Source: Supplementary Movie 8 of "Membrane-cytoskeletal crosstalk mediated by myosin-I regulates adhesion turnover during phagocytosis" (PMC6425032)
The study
The authors examine what two actin-based motors, myosin 1e and myosin 1f, do when macrophages take up antibody-coated targets. One assay is "frustrated phagocytosis": cells spread on a flat IgG-coated surface that they cannot engulf, and some form circular actin waves at their underside.

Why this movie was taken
To probe how cells in this assay are attached to the surface, using a micropipette to push on them. The cells are RAW264.7 mouse macrophages on IgG-coated glass; no knockout or drug is mentioned. Two cells express Lifeact-EGFP (green), which labels F-actin; myosin is not labelled here. Upper panel: DIC, showing the cells and the micropipette (dark rod entering from the right). Lower panel: TIRF of the same field, showing only fluorescence close to the glass. At the start the upper-left green cell has an actin wave (the ring) and the lower-right green cell does not. Another cell at the top of the DIC panel has no evident green signal. No clock is printed and the frame interval is not known to us; a scale bar is drawn, but its length is not known to us.

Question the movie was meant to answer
How do cells with and without an actin wave respond when pushed with a micropipette?

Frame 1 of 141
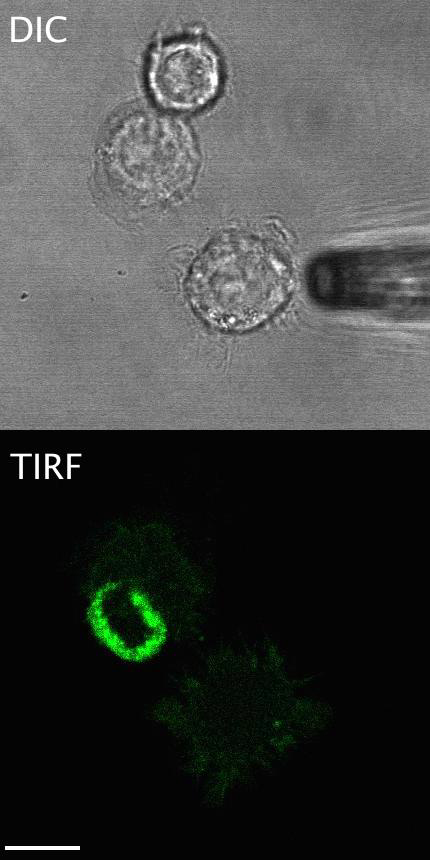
These macrophages are attempting to eat a surface they cannot engulf. Fcγ receptors bind IgG on the glass and, as known from other work, signal through Src-family kinases, Syk, PI3K and Rho-family GTPases to drive Arp2/3-dependent actin assembly. On a particle, this actin would push a phagocytic cup closed; on flat glass, the cell spreads, and some cells form a ring of actin that keeps assembling at its front and disassembling behind. Receptor–IgG bonds and integrins probably both hold the underside down, while class 1 myosins can link membrane to actin.

Actin at the underside is organised very differently in the two Lifeact cells. The upper one concentrates F-actin in a thick, nearly closed ring beneath one side of the cell, where DIC shows a thin, spread margin; its interior and the rest of the footprint are actin-poor. A single frame cannot show which way the ring is travelling. The lower cell has only weak Lifeact near the glass, with spiky edges that could be filopodia or retraction fibres, and a few small puncta. The rounded, unlabelled neighbour looks poorly spread.

The pipette waits beside the wave-free cell, which shows no deformation yet. Pushing will test whether each cell's footprint stays anchored, peels or slides, and whether its actin responds.

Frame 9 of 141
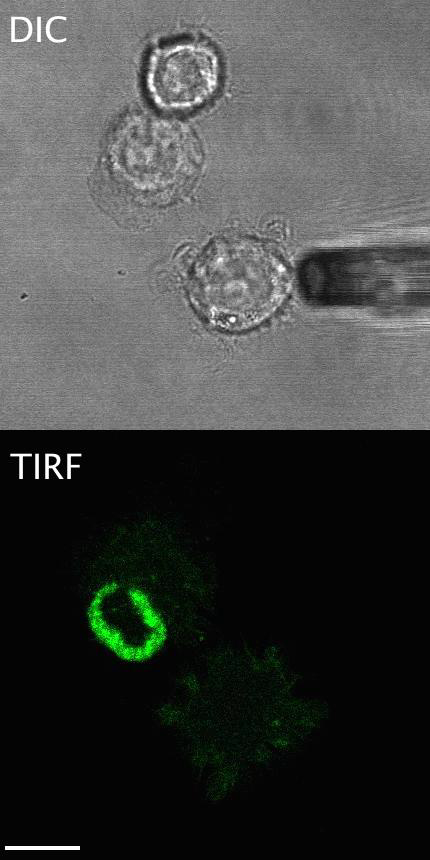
Both Lifeact cells are still showing their unforced behaviour, because the pipette stays still for most of this interval and only advances to the edge of the wave-free cell at its end. That cell's outline is not clearly indented or displaced, so its adhesion has not yet been tested.

The wave-free cell is not inactive, though. In DIC, its small peripheral folds change shape, including before the pipette moves, consistent with ruffling driven by actin turnover. Its Lifeact footprint keeps the same spiky outline apart from small edge changes, so these ruffles probably lie mostly above the thin TIRF layer.

In the neighbour, the actin ring keeps its place, size and open gap while its texture and inner edge change subtly. F-actin may be turning over within a nearly stationary structure, but Lifeact intensity alone cannot measure turnover, and without a frame interval slow travel cannot be excluded. This steady ring and footprint are the baseline for the push.

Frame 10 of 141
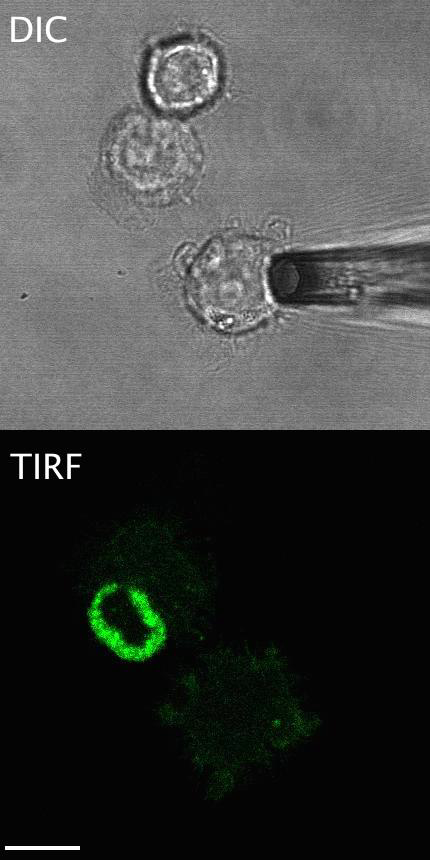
The pushed macrophage yields in its body while its underside stays largely anchored. The pipette has driven the near side of the wave-free cell inward by roughly a quarter of its width, leaving a flattened face with a bright rim against the tip. The opposite edge and internal granules shift only slightly, so the soft cortex and cytoplasm absorb most of the displacement rather than the whole cell sliding.

Lifeact near the glass still extends beneath the pipette, well past the indented face, so part of the basal contact remains in place under the tip. Its margin there has drawn in slightly and spikes look shorter, which may be early peeling or bending of protrusions. One punctum near the tip is brighter: local actin assembly, or actin pressed closer to the glass, could explain it.

No actin wave has appeared in this cell, and the untouched neighbour's ring is unchanged.

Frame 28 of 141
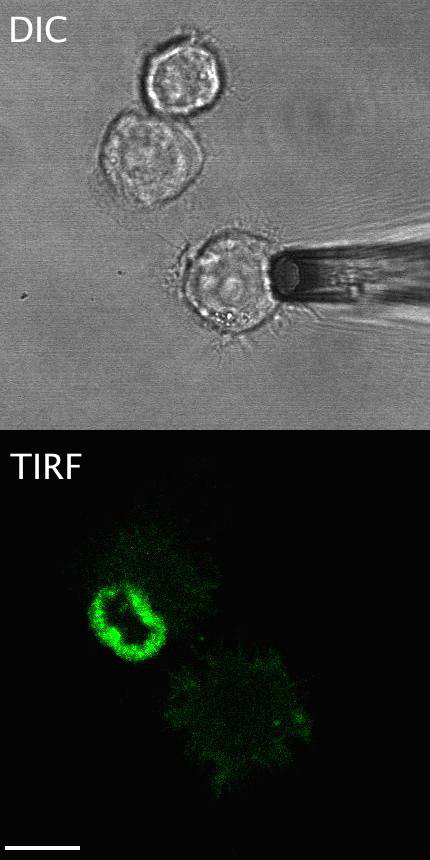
The pushed macrophage neither slides away nor springs back under a held load. The pipette stays put, and the flattened face, granules and far edge of the wave-free cell remain close to where the push left them, so adhesion is probably balancing the force.

Its periphery is remodelling: the large folds gradually collapse, leaving a smoother body fringed by fine spikes. The Lifeact footprint draws in slightly beside the pipette and also on the opposite side. Retraction on both sides fits modest withdrawal of the margin, with the spikes perhaps retraction fibres, better than simple peeling under the tip. Because folds were already changing before contact, force need not be the cause. The punctum persists without growing into a wave.

The untouched neighbour's ring keeps its outer position, but its gap narrows and its inner border becomes more irregular, consistent with local actin assembly. Its body margin sharpens and becomes angular in DIC, probably reflecting a change in cell shape above the ring.

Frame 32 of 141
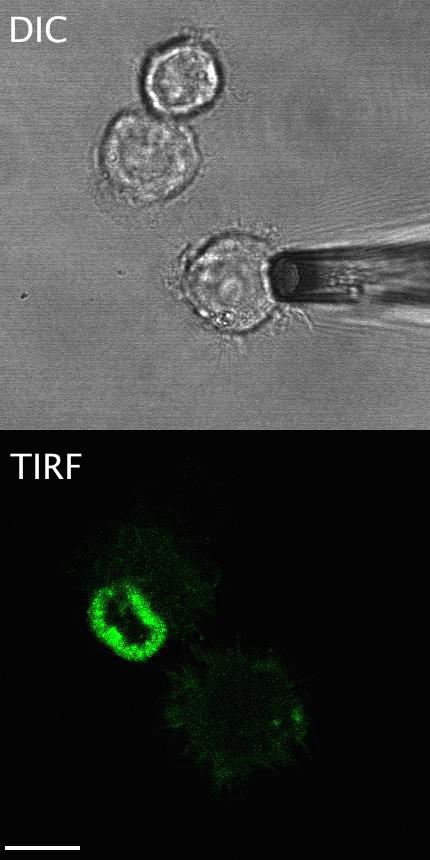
The pushed macrophage keeps holding its ground under the unchanged load: its flattened face and opposite edge stay nearly where they were, so the balance between force and attachment persists. Near the glass, its Lifeact margin beside the pipette creeps slightly inward, and the lobe on its lower side thins to fine spikes. The actin punctum farther in stays put, which suggests slow trimming of the edge rather than sliding of the whole underside. The spikes may be retraction fibres still tethered to IgG, but TIRF cannot separate detachment from local actin loss. No wave forms.

In the untouched neighbour, the actin ring keeps its position and outer shape, with only minor changes along its inner border. Its angular body margin softens slightly above this stable ring, so small changes in body shape need not move the actin below. Its attachment remains untested.

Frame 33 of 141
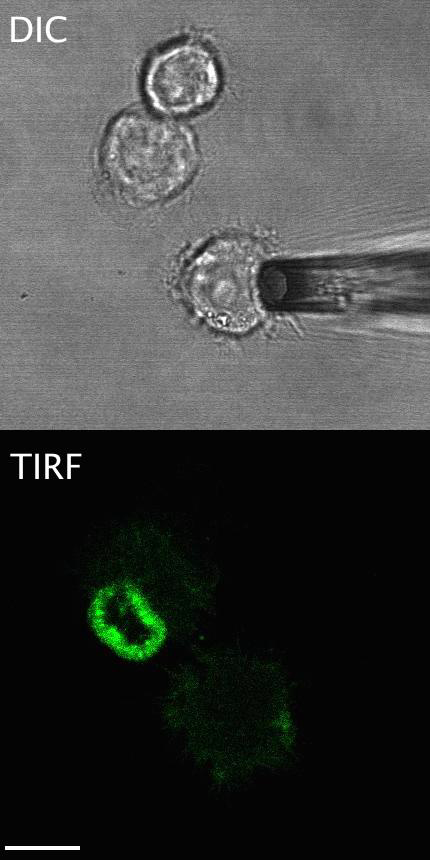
The pipette has pushed again, and the wave-free macrophage yields further in its body, but this time part of its underside gives way too. Its flattened face becomes a concave notch, and the nucleus-like central structure and nearby granules move away from the tip, while the far edge barely shifts. The cell is therefore compressed against a still-anchored far side rather than slid as a whole.

Near the glass, the Lifeact margin facing the pipette retreats by about as much as the tip advances. The inner actin punctum is no longer distinct, and a patch remains at the new edge. This suddenness fits local peeling or dragging better than the slow trimming seen earlier. Spikes beside the lower side of the tip also shift, so at least some were not firmly fixed, qualifying the earlier tether idea.

General dimming also affects the neighbour's footprint, so it cannot be read as force-induced actin loss. The neighbour's ring keeps its shape and position, still untested.

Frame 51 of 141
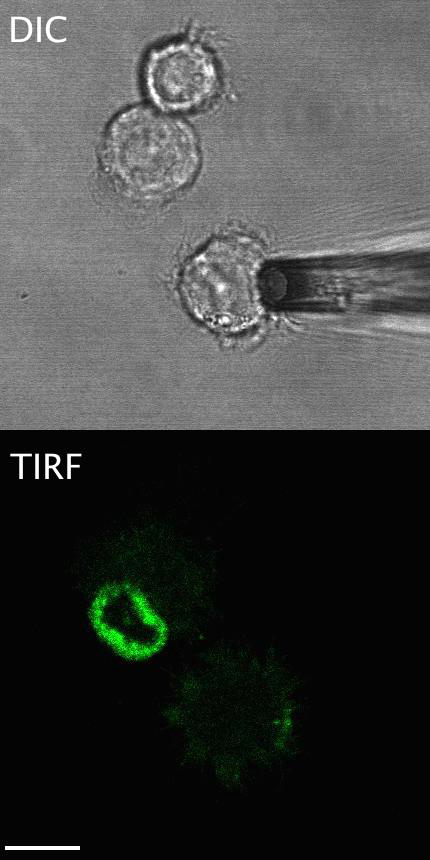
The pushed macrophage accommodates a second held load without sliding or springing back. The pipette is still, the notch persists, and the central structure and lower granules stay almost in place. The body gradually rounds, its far face filling slightly outward and smoothing, probably as cortex and cytoplasm redistribute around the indentation.

The underside also stops retreating after its sudden withdrawal. Short spikes reappear beneath the tip, and the Lifeact patch at that margin brightens modestly, then breaks into small puncta. This fits limited local actin remodelling and perhaps renewed contact with IgG, though small height changes in TIRF could contribute. Rounded folds or blebs form along the lower side beside the tip, so the surface remains active; pressure or ruffling could drive them. No wave follows.

The untouched neighbour's body becomes rounder while its ring holds position and outline, with only inner texture changing. Its attachment is still untested.

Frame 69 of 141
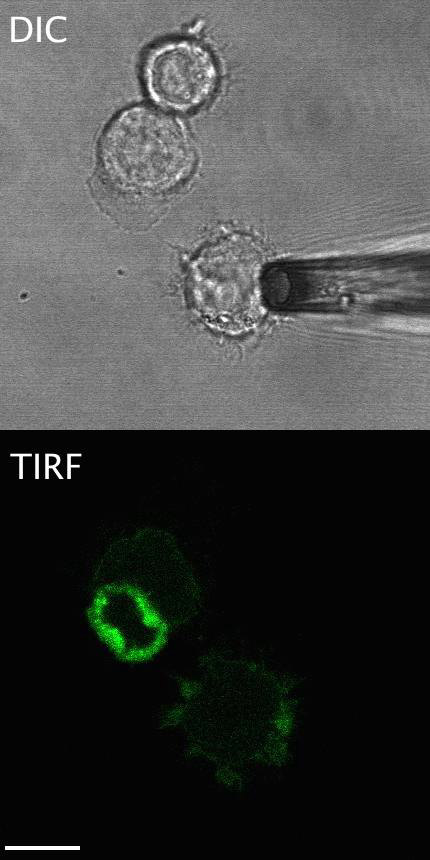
The pushed macrophage holds its position under the still-loaded pipette: its indentation persists and its footprint does not slide. Only a small part of its apparent gain in basal F-actin can be called real. Early in this interval Lifeact almost vanishes from both cells at once and then returns, with a simultaneous change of DIC focus. Lobes on the far and lower margins are brighter immediately afterwards and then stay nearly constant, so refocusing probably revealed actin that was already there. After that step, the puncta beneath the tip do merge into a broader patch and its total signal rises by roughly a tenth. Local assembly in a re-adhering margin could explain this, but force need not be the cause. The actin stays in separate patches, with no travelling ring.

The untouched neighbour's ring returns in the same place and shape, so the blackout was not wave collapse. The actin-poor interior also clears at the moment of refocusing, so this is weak evidence for turnover. DIC now shows a thin lamella whose outer edge matches the ring's; the wave probably fills this flat, body-free extension. The lamella sharpens at the same step, so it need not be new, and the rounding and fold loss I described earlier may partly reflect focus drift.

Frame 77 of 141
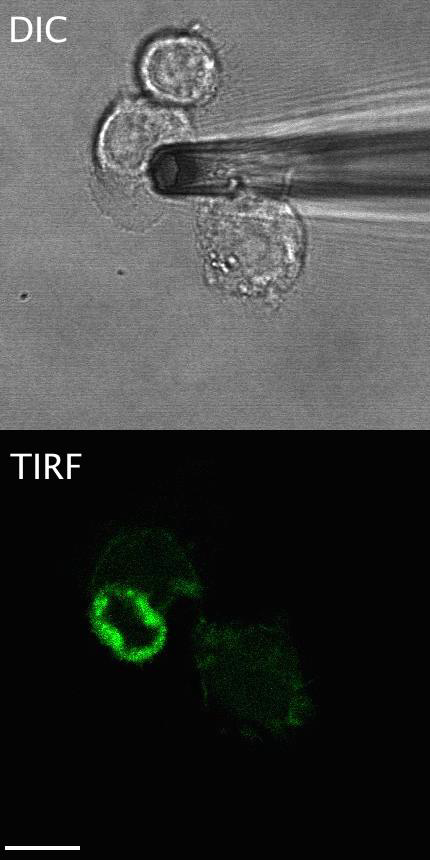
The wave-free macrophage first recoils, then loses its hold on the glass. When the pipette withdraws, its notch rounds out promptly while the far side stays put, so much of the indentation was stored elastically in cortex and cytoplasm rather than being permanent. The shaft then comes round to its other side and sweeps broadly across it. The body compresses first and the near-side lobes are lost while lateral lobes hold; then body, granules and Lifeact footprint shift together by about a third of a cell width. Several spikes and small lobes survive on a more diffuse footprint that still lies near the glass. That fits rupture of some peripheral contacts and dragging of the underside, rather than complete detachment.

The wave-bearing cell is now being tested. The tip dents its body beside the ring and pushes it by roughly a tenth of its width, enough to nudge the unlabelled partner slightly, yet the ring keeps its position and nearly all of its shape. A Lifeact patch appears abruptly at the adjacent margin, probably cortex pressed into the TIRF layer, though rapid assembly is possible. The stable ring suggests firm basal attachment, but this push differs from the sweep, so the two cells' resistance is not yet comparable.

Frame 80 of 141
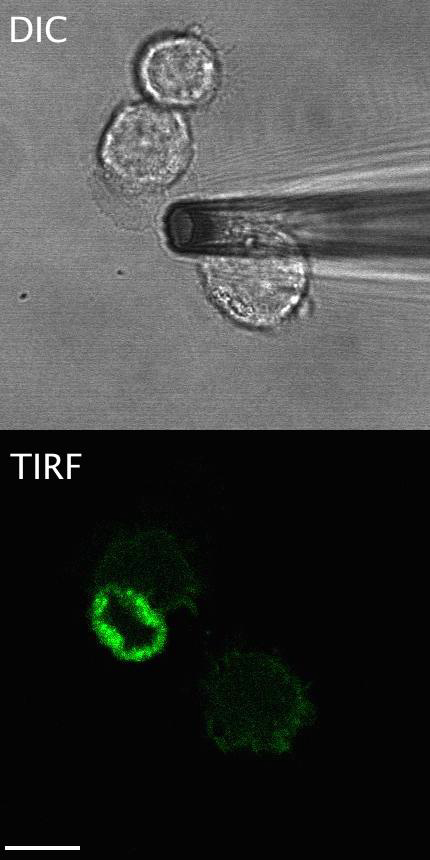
The wave-free macrophage loses its grip again as the shaft sweeps back across it, yielding in two steps. Its body first compresses and rounds while the spiky Lifeact footprint largely holds. The footprint then jumps along the push by roughly a fifth to a quarter of a cell width, its near edge retreating and its far edge advancing. The spiky margin gives way to a rounder outline with small far-side lobes, which fits adhesions resisting until overloaded, then failing together. Granules shift further than the footprint and crowd against the far cortex, so the body also shears or rolls over its base.

The wave-bearing cell, released from the tip, rounds out its dent, and its slightly displaced body springs back almost to where it was, so that deformation was largely elastic. Its Lifeact patch fades to a thin, spiky edge as the load lifts, favouring cortex pressed towards the glass over lasting new assembly. Its ring and flat lamella stay put, consistent with firm attachment there, though the loads on the two cells still differ.

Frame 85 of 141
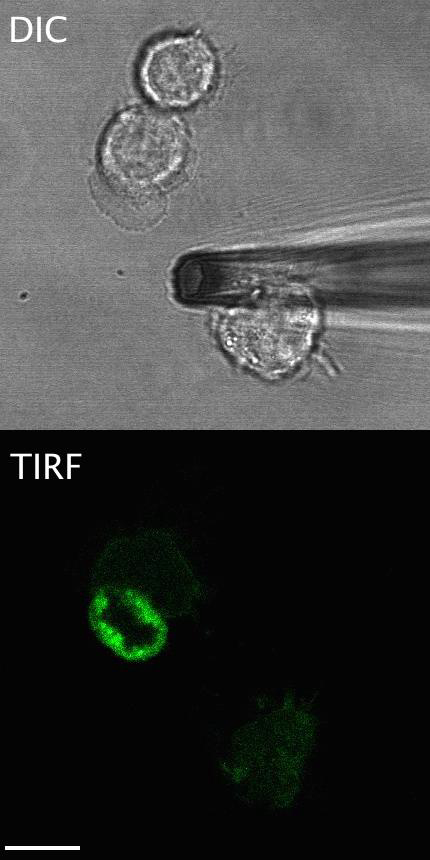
The wave-free macrophage has lost most of its effective hold on the glass and is now carried by the pipette. Body and Lifeact footprint move away from the neighbour together, by roughly half a cell width. They also follow the shaft when it draws back along its axis and then returns, so the cell is probably gripped by friction or stuck to the glass rod. Contacts that resisted earlier pushes apparently do not re-form strongly enough to stop it.

Its underside remains within the TIRF layer but becomes narrower and irregular. Spikes on the trailing side could be membrane or retraction fibres pulled behind. A forked protrusion emerges on the leading side, so it is not a simple trailing fibre; a matching Lifeact lobe appears near the glass and then fades while the fork persists, perhaps because it lifts away.

The neighbour, not touched now, keeps its ring in place beneath the flat lamella, with only small local actin changes. No wave starts in the dragged cell.

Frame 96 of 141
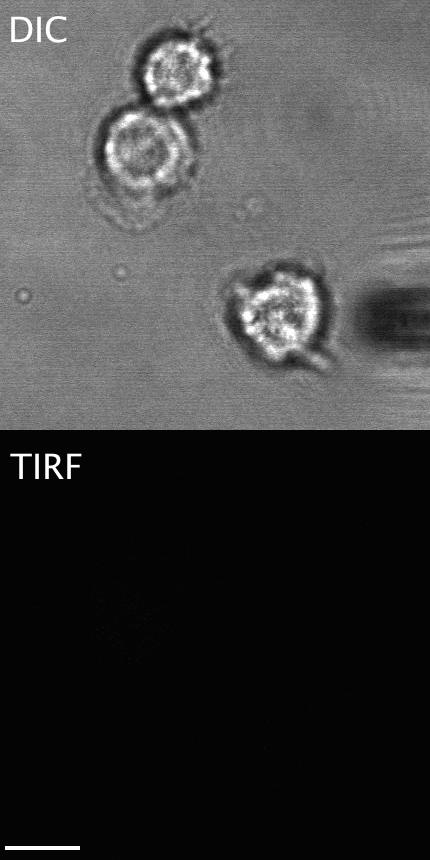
The wave-free macrophage loses most of its remaining basal contact as the pipette lifts, but it is not carried off and soon begins to regain contact. It follows the shaft in both directions, including about a third of a cell width back toward its neighbour when the pipette rises. A push alone could not cause this return, so the cell probably sticks to the glass rod. Its Lifeact footprint first narrows, then in a single step drops to about a fifth of its signal, leaving a faint central patch. The neighbour's signal stays bright, so this fits the underside peeling from the glass, though some loss of cortical actin could add to it. When the pipette withdraws, the cell comes free of it and stays put, body still rounded and protrusion attached, so its bond to the rod was reversible. The central patch then grows back to about half of its signal before lifting, without any change in the neighbour's ring, which suggests the base is settling onto IgG again.

The neighbour's ring and lamella keep their place throughout this manipulation. The final loss of Lifeact in both cells coincides with defocus of every cell, so it reflects a focus change, not wave collapse.

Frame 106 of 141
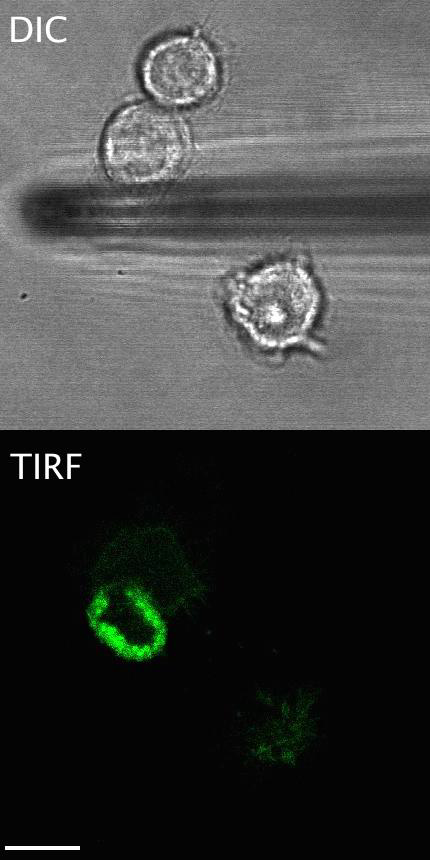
The wave-free macrophage, now free of the rod, keeps rebuilding contact near the glass. Focus flickers at first, but once it is steady its Lifeact signal rises by about a quarter while the neighbour's ring stays level, so focus alone does not explain the gain. The signal takes the form of small puncta and short streaks spreading over a wider area, as expected if the base resettles onto IgG and forms scattered new contacts. The earlier loss of basal contact was therefore at least partly reversible. The forked protrusion persists, and no wave forms. The shaft crosses the cell's lower side without dragging it, probably passing above, so this is not evidence of stronger adhesion.

The wave-bearing macrophage still has its actin ring. Lifeact shows the same near-closed ring in the same place beneath the lamella, with only small changes in texture. This confirms that the blackout was optical and that neither the wave nor its attachment was lost.

The shaft ends up over this cell's lamella. Neither body nor ring is clearly displaced, and because the shaft is blurred, contact is uncertain; this looks like positioning for a test rather than resistance to load.

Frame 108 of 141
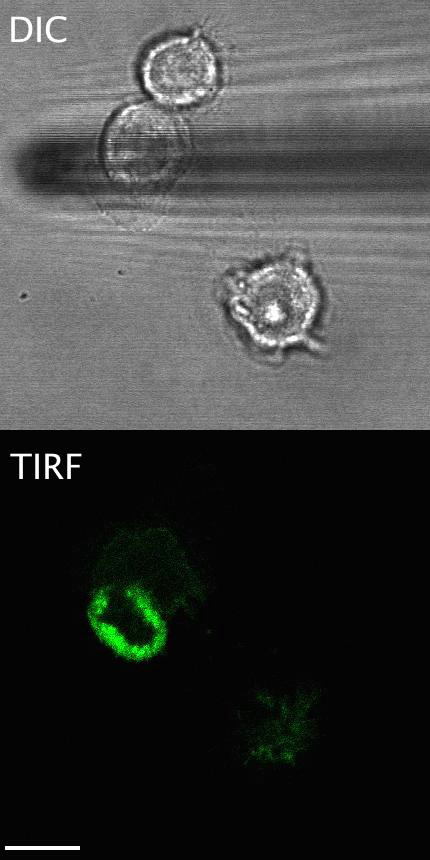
The wave-bearing macrophage has not yet been loaded in a way that tests its grip. The shaft sweeps from over its lamella to across the middle of its body, but the body does not dent, shift or flatten. Its rounded outline and granules stay visible through the blurred shaft, so the pipette is most likely passing above the cell. If it brushes the dorsal cortex at all, the force is too small to deform it. This supports my earlier reading of positioning rather than resistance.

As the shaft clears the lamella, that thin extension reappears intact, its outer edge still matching the outer edge of the actin ring. The ring keeps its place, size and gap near the glass, with only fine changes in texture, consistent with ongoing actin turnover in a nearly stationary structure.

The wave-free cell also stays put, with sparse basal puncta and streaks and its fork unchanged. Its resettled contact is stable without load, and no wave forms.

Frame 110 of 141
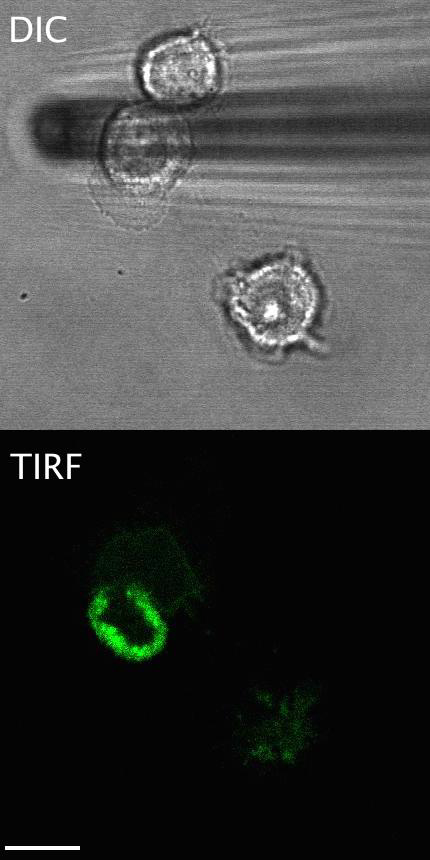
The wave-bearing macrophage still holds its place without a clear test of its grip. The shaft passes over the upper half of its body to the border with the unlabelled neighbour, yet the body's outer rim and granules do not shift with it. The upper contour looks flatter under the shaft, but shading could account for this. The tip is better defined than before, so the pipette may be coming down toward the cells, but firm contact is not evident. The unlabelled cell stays beside its partner and is not visibly displaced.

Near the glass, the actin ring and faint surrounding footprint keep their positions, and the uncovered lamella still follows the ring's outer edge. The absence of even a small shift means little force is reaching the underside, so this is not yet evidence of strong adhesion.

The wave-free cell rearranges its sparse basal puncta and streaks only slightly, consistent with weak local actin turnover, and still forms no wave.

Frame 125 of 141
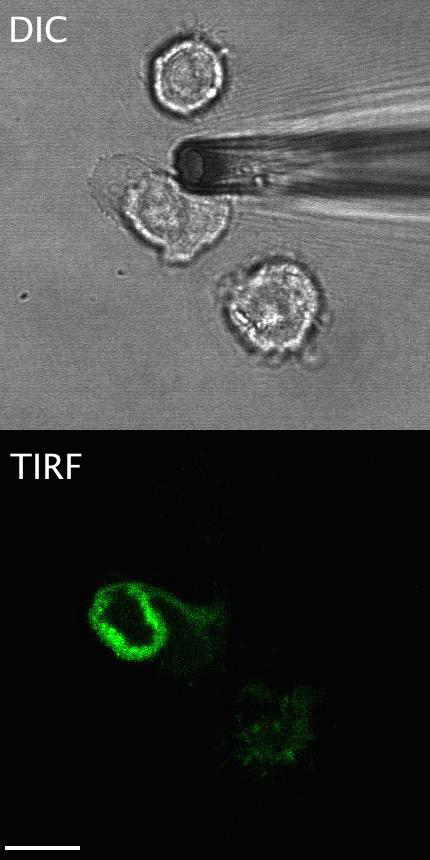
The wave-bearing macrophage now gets a real test, and its grip proves concentrated in the ring region. As the pipette comes down and sweeps toward the wave-free cell, it indents the body, parts it from its unlabelled partner and pushes it about a quarter turn around the ring, by roughly three-quarters of a cell width. The weak Lifeact footprint outside the ring slides with the body, yet the ring barely moves or deforms, and the lamella stays over it, now exposed on the other side of the displaced body. The body thus pivots about this anchored patch, whereas the wave-free cell's whole footprint slipped with its body. The partner shifts only about a tenth of its width and then starts back.

On IgG-coated surfaces, macrophages can build podosomes, actin cores with associated paxillin and talin [PMC9329332]. Similar adhesive units, or dense receptor–IgG bonds, could lie beneath this grainy ring and resist the load, but neither is labelled and the forces on the two cells are unmatched.

A Lifeact band closes the ring's gap and continues as a curved strand toward the tip. This is probably footprint margin gathered and stretched under tension, though new assembly could contribute. The wave-free cell, unloaded, stays put without a wave.

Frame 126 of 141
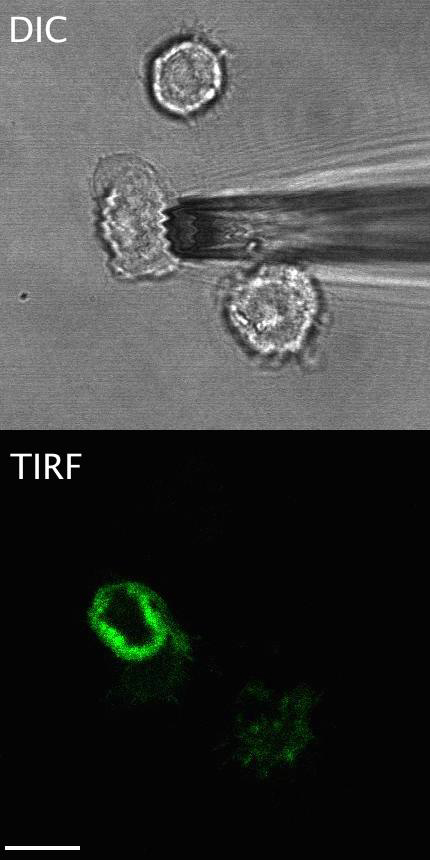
The wave-bearing macrophage is swung further around its anchored patch, and the ring again resists. The pipette pushes the body about half a cell width, elongating it against the tip so that it now lies partly over and beyond the ring, on the side opposite the exposed lamella. The weak Lifeact footprint follows the body, reappearing as a faint, spiky area there, while the ring keeps its place and nearly all its shape. Attachment outside the ring therefore yields repeatedly, while attachment beneath it holds against pulls from different directions.

The body's zigzag edges match those of the tip and reflect motion during image scanning, not ruffles. The lamella's outer rim stays smooth, which suggests the body moves with the pipette while the ring region does not.

The curved Lifeact strand shortens and folds back along the ring as the body swings in, favouring stretched margin over new assembly. The shaft reaches the wave-free cell's edge without displacing it, perhaps passing above.

